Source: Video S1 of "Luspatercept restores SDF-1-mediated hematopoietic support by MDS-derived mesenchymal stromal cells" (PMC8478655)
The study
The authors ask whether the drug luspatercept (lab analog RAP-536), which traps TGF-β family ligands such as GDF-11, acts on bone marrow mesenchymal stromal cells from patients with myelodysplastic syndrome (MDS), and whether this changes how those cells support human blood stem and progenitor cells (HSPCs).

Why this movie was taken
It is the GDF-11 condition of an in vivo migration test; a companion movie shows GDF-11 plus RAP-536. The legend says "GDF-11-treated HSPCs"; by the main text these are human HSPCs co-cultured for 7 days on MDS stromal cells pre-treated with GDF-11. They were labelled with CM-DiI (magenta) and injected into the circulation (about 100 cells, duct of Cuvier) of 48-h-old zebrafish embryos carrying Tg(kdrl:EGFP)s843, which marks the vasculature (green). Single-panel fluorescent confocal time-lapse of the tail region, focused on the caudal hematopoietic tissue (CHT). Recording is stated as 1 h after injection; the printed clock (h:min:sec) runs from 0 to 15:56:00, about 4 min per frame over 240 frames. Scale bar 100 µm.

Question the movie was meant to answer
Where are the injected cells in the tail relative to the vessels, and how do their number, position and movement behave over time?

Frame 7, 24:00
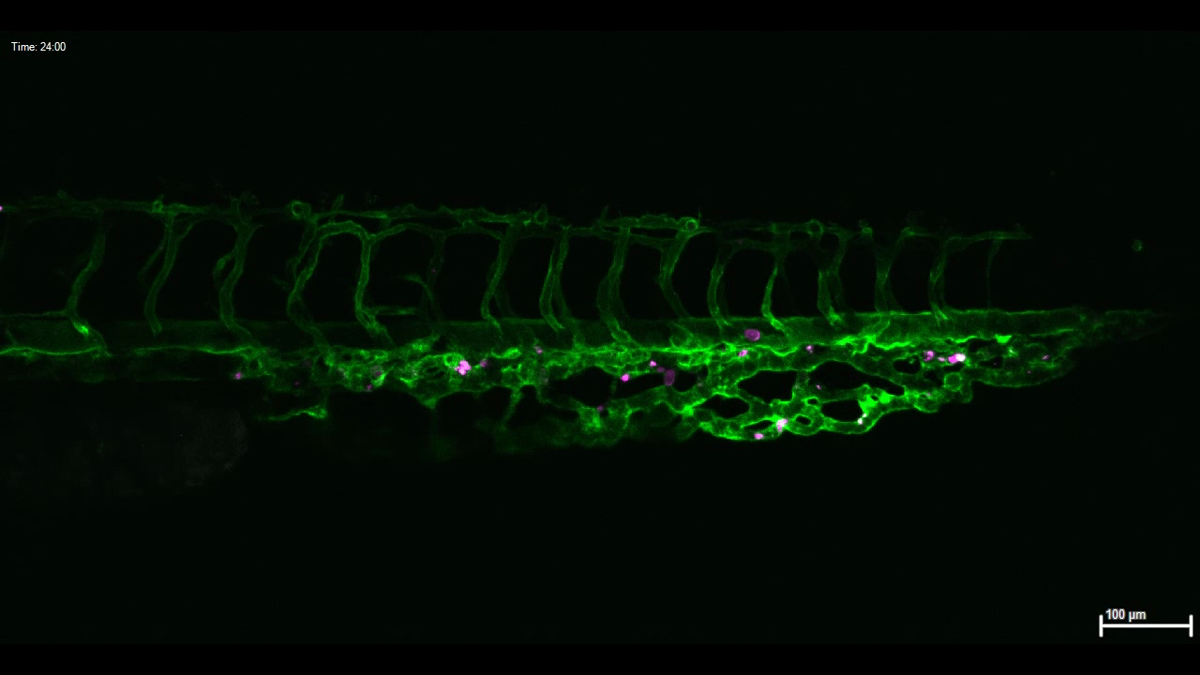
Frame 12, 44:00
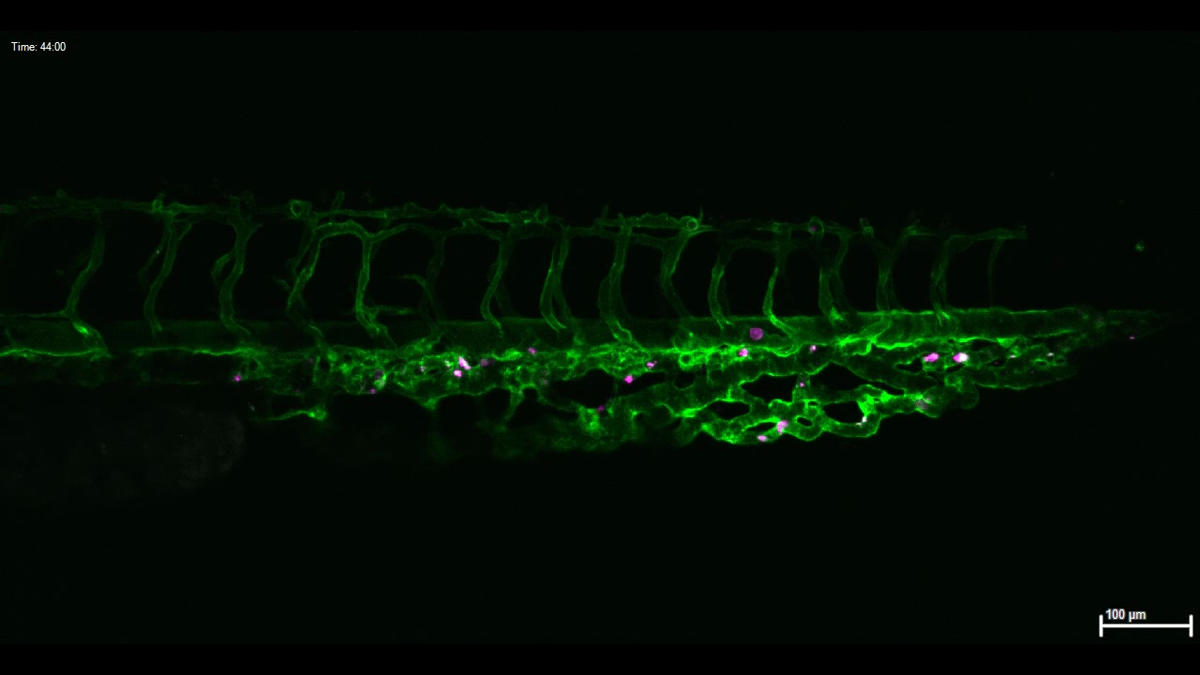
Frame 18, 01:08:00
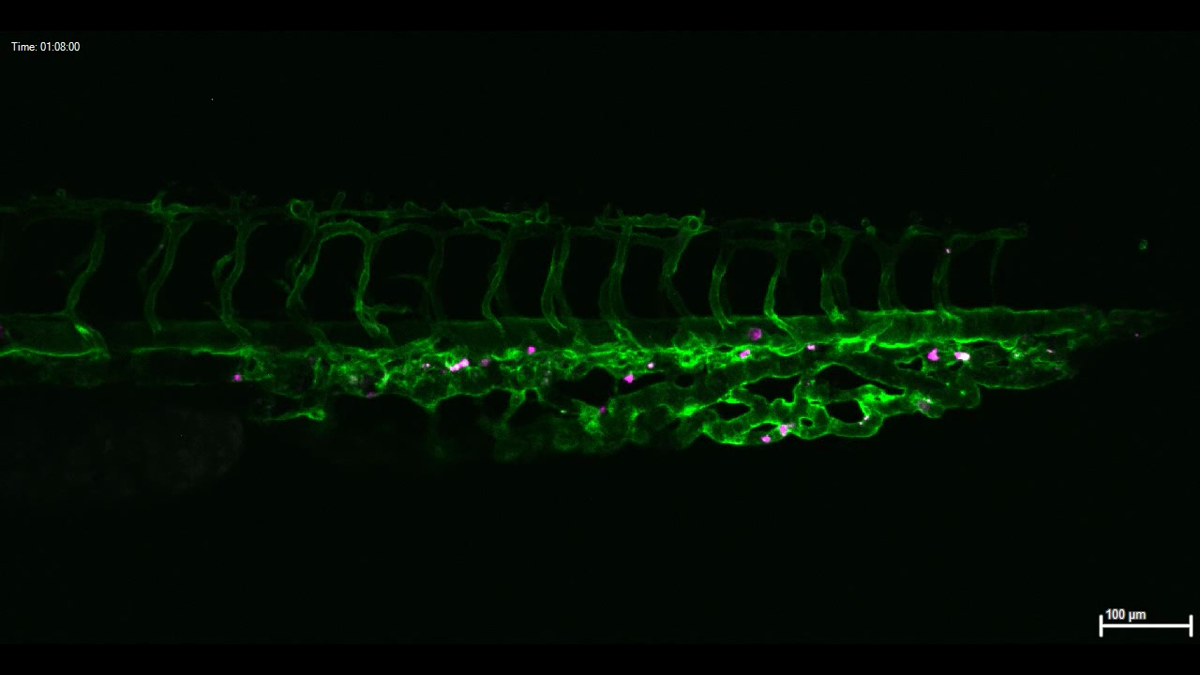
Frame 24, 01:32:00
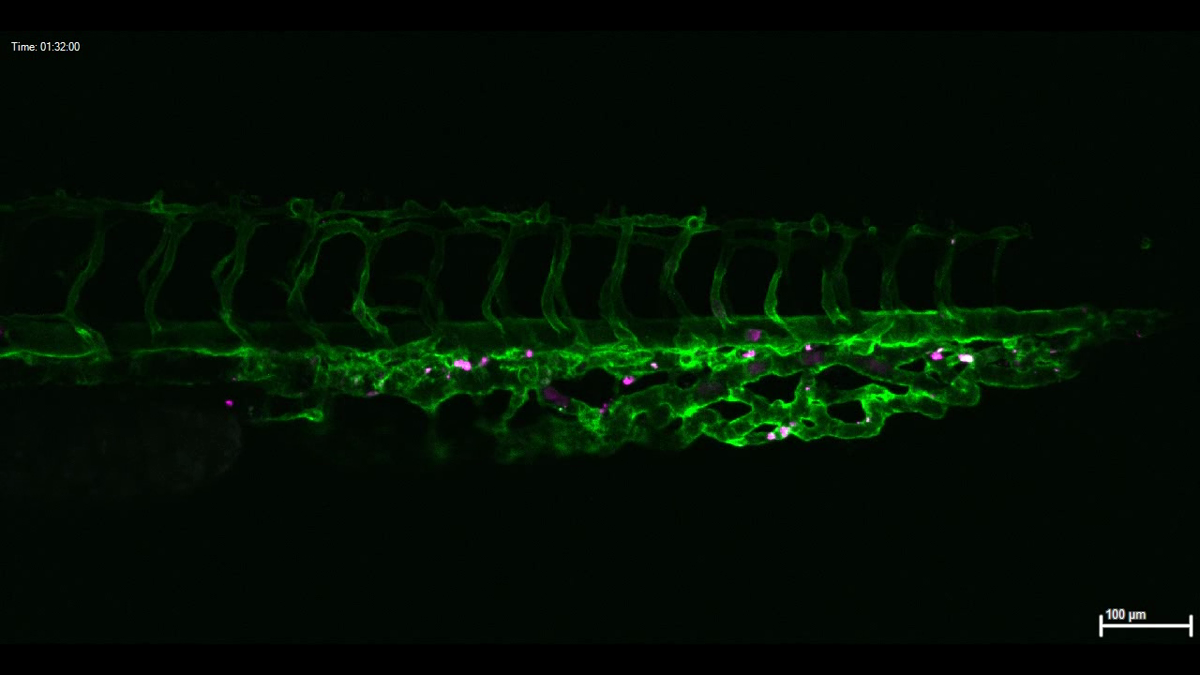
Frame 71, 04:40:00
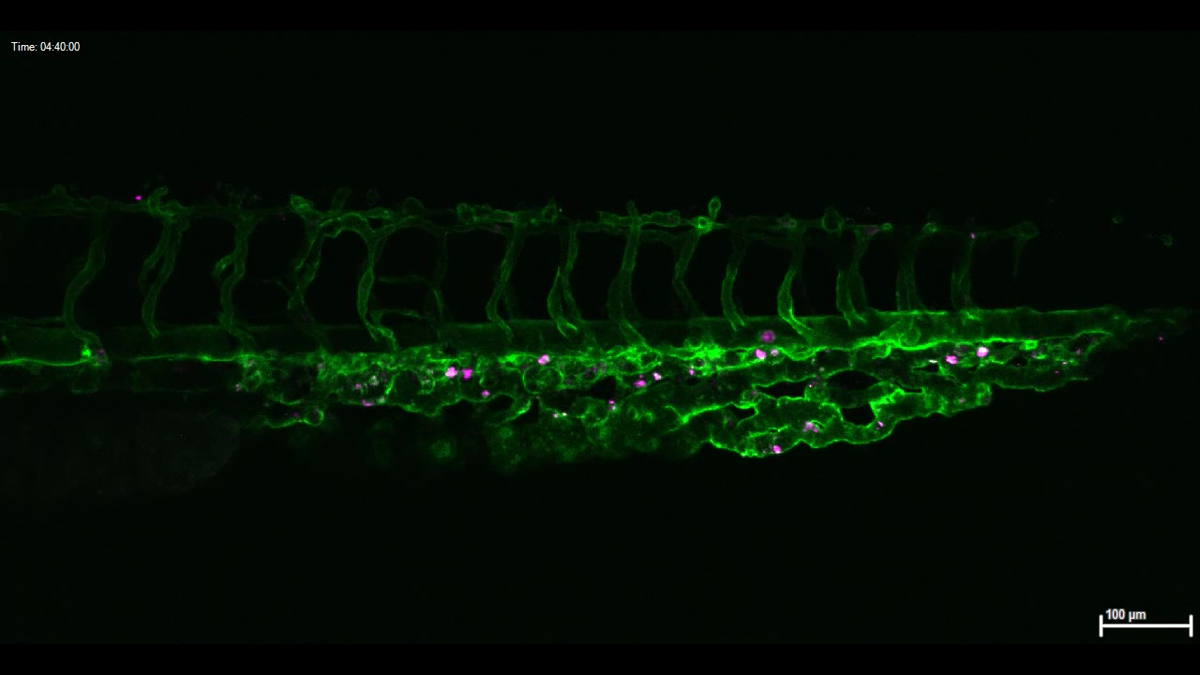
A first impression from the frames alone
A labelled body leaves the venous niche and crosses the tail dorsally. Frames: a small body moves off the ventral vein wall at frames 21-22 leaving a speck behind, waits in tissue, re-crosses the plexus, then travels about 220 µm dorsally from about frame 53 to 71 outside kdrl:EGFP signal and continues along the dorsal vessel until lost at about frame 87. Inference: amoeboid interstitial migration. Travel away from a homing niche suits a macrophage that took up label, but reverse egress of a human cell is not excluded. The identity link across the plexus is moderately secure.

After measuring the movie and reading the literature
Labelled speck leaves niche and crosses the tail
In one young zebrafish a single tiny dye-labelled body leaves the blood-vessel niche in the tail and moves about 220 micrometres through tissue between vessels to the back of the fish; it may well be debris of an injected human cell carried inside one of the fish's own scavenger cells, but no marker tests this.

The movie was made to show where injected human blood progenitors settle in a zebrafish tail. One labelled body in this one fish does the reverse. It starts on the wall of the ventral vein at the trunk end, detaches around frame 21 and leaves a small labelled speck behind. It waits about an hour in tissue without vessel signal, goes back through the end of the plexus to within about 4 µm of its first site, and then heads dorsally. Between frames 53 and 71 it covers 219 µm net along a 264 µm path in 72 minutes, midway between two intersegmental vessels, and then follows the dorsal vessel rostrally to frame 85. Surrounding vessel signal is at background for much of the crossing, drift is one to two pixels, and the link holds in 68 of 69 frames. The first reader's account is correct, except that the last point, frame 87, is doubtful.

What the body is remains untested. No macrophage, neutrophil or human marker is present, and there is no depth information. Two checks did not help the carried-debris reading. Its width, 5.3 µm, looked small beside free saturated cells of 8-12 µm, but it is ordinary among unsaturated labelled bodies (median 4.9 µm). And no carrier outline appears around it. In its favour, the dot does not stretch when fast (16 fast frames, aspect ratio 1.20 against 1.26 when slow), though at five pixels this is a coarse test. It also stops, returns and leaves a piece behind. In the companion movie one cluster of dots leaves the aorta outline, wanders about 45 µm through vessel-free tissue while its dots rearrange, and returns, as phagosomes inside a host cell would. I put labelled debris carried by a fish phagocyte at about 0.70 and an intact crawling human cell at 0.13.

The source paper does not report the event. Its zebrafish figure shows stills and tail counts, and it cites the absent adaptive immune system as the reason human cells persist. A later paper shows macrophages rapidly engulfing human CD34 cells in this very tissue, and another reports DiI retention in dead cells and likely transfer to host tissue. The biology is thus known; what is left is a single track of such a journey. Its value is a modest caution: in these two movies, two extravascular moving objects (one long, one brief) cannot be taken as migrating human cells without a second marker. The same recording in an mpeg1/mpx double reporter with a human nuclear marker would decide it.

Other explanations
1. Intact human HSPC leaving the niche and crawling (0.13). For: CM-DiI marks injected material; size within the range of other unsaturated bodies; no visible carrier. Against: no stretching at speed, smaller than the free round saturated cells (8.2-12.2 µm, widths partly inflated by saturation), a fragment left behind, travel away from the niche.
2. Small living human fragment moving by itself (0.03). For: size. Against: over an hour of fast, persistent movement.
3. Inside a faint or unlabelled vessel (0.05). For: no depth information; its path overlies the aorta at frame 54 and the plexus at frames 40-51. Against: surrounding green at background at frames 55-64 while thin vessels nearby are visible; arterial flow would carry it off within one frame; long pauses.
4. Two bodies joined into one track (0.03 for frames 53-71; about 0.1 across the plexus). Against: no other comparable candidate in any linked frame; no jump above 17 µm in frames 22-53. The 53-54 step is 50 µm and is the weakest link of the run.
5. Debris on the skin or in the mount, or stage drift (0.03). Against: at most 1-2 px drift, origin at the vein wall, return to the same site.
The remaining 0.03 is for explanations not listed.

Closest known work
Nearest: PMC11063059 (opened): in zebrafish embryos, mpeg1:mCherry macrophages rapidly engulf transplanted human CD34 cells, including in the caudal hematopoietic tissue, and macrophage depletion improves survival. Same: species, human HSPCs, site, timing, clearance. Left as new: one frame-by-frame track of labelled material leaving the niche and crossing the trunk; the passages read describe engulfment, not such a journey.
PMC7411039 (opened): same group's earlier xenograft paper; macrophages increasingly coincide with breast cancer cells and a perivascular host cell encloses one. Differs: tumour cells; no long carriage in the passages read.
PMC10353338 (opened): DiI overestimates xenograft growth, likely by transfer to host tissue and retention in dead cells. Same: labelling caveat. Differs: no moving carriers tracked.
PMC6008850 (opened): human CD34 transplant into zebrafish; says removal by macrophages and neutrophils should be studied.
PMC5608703 (opened): HSPC expansion screen, not a match.
PMC7917198 (opened): leukocyte speed methods; no usable numbers in the passages seen.
PMC7895829 (search result only): innate clearance of cancer xenografts.

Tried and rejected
- Small size as proof of a fragment: rejected. The contrast was with saturated cells; against 191 unsaturated round blobs (repeat detections, not 191 cells) the body is ordinary.
- Search for a carrier outline by radial profile in three channels, frames 56-64: none found. A weakly autofluorescent carrier would be missed, and I had no known carrier to check the method on.
- Drift by registration: at most 1-2 px over the dorsal run.
- Mistaken identity: candidates counted in every frame. My first linker lost the body at frame 54, because the step exceeded its 45 px limit, and jumped to the left-behind speck; corrected in a check.
- More long interstitial tracks in both movies: a green-negative linker recovered the known track only in pieces (frames 21-38, 54-66, 72-85), so similar ones may be missed. Other hits were slow bodies near the tail tip, a large body in an intersegmental vessel at frames 43-61, and the S2 cluster; the printed S2 list was cut off at the end.
- Main-movie detections at frames 170-194 near x236, y410 are a different, dim greyish body.
- Drug effect: one movie per condition, not testable.

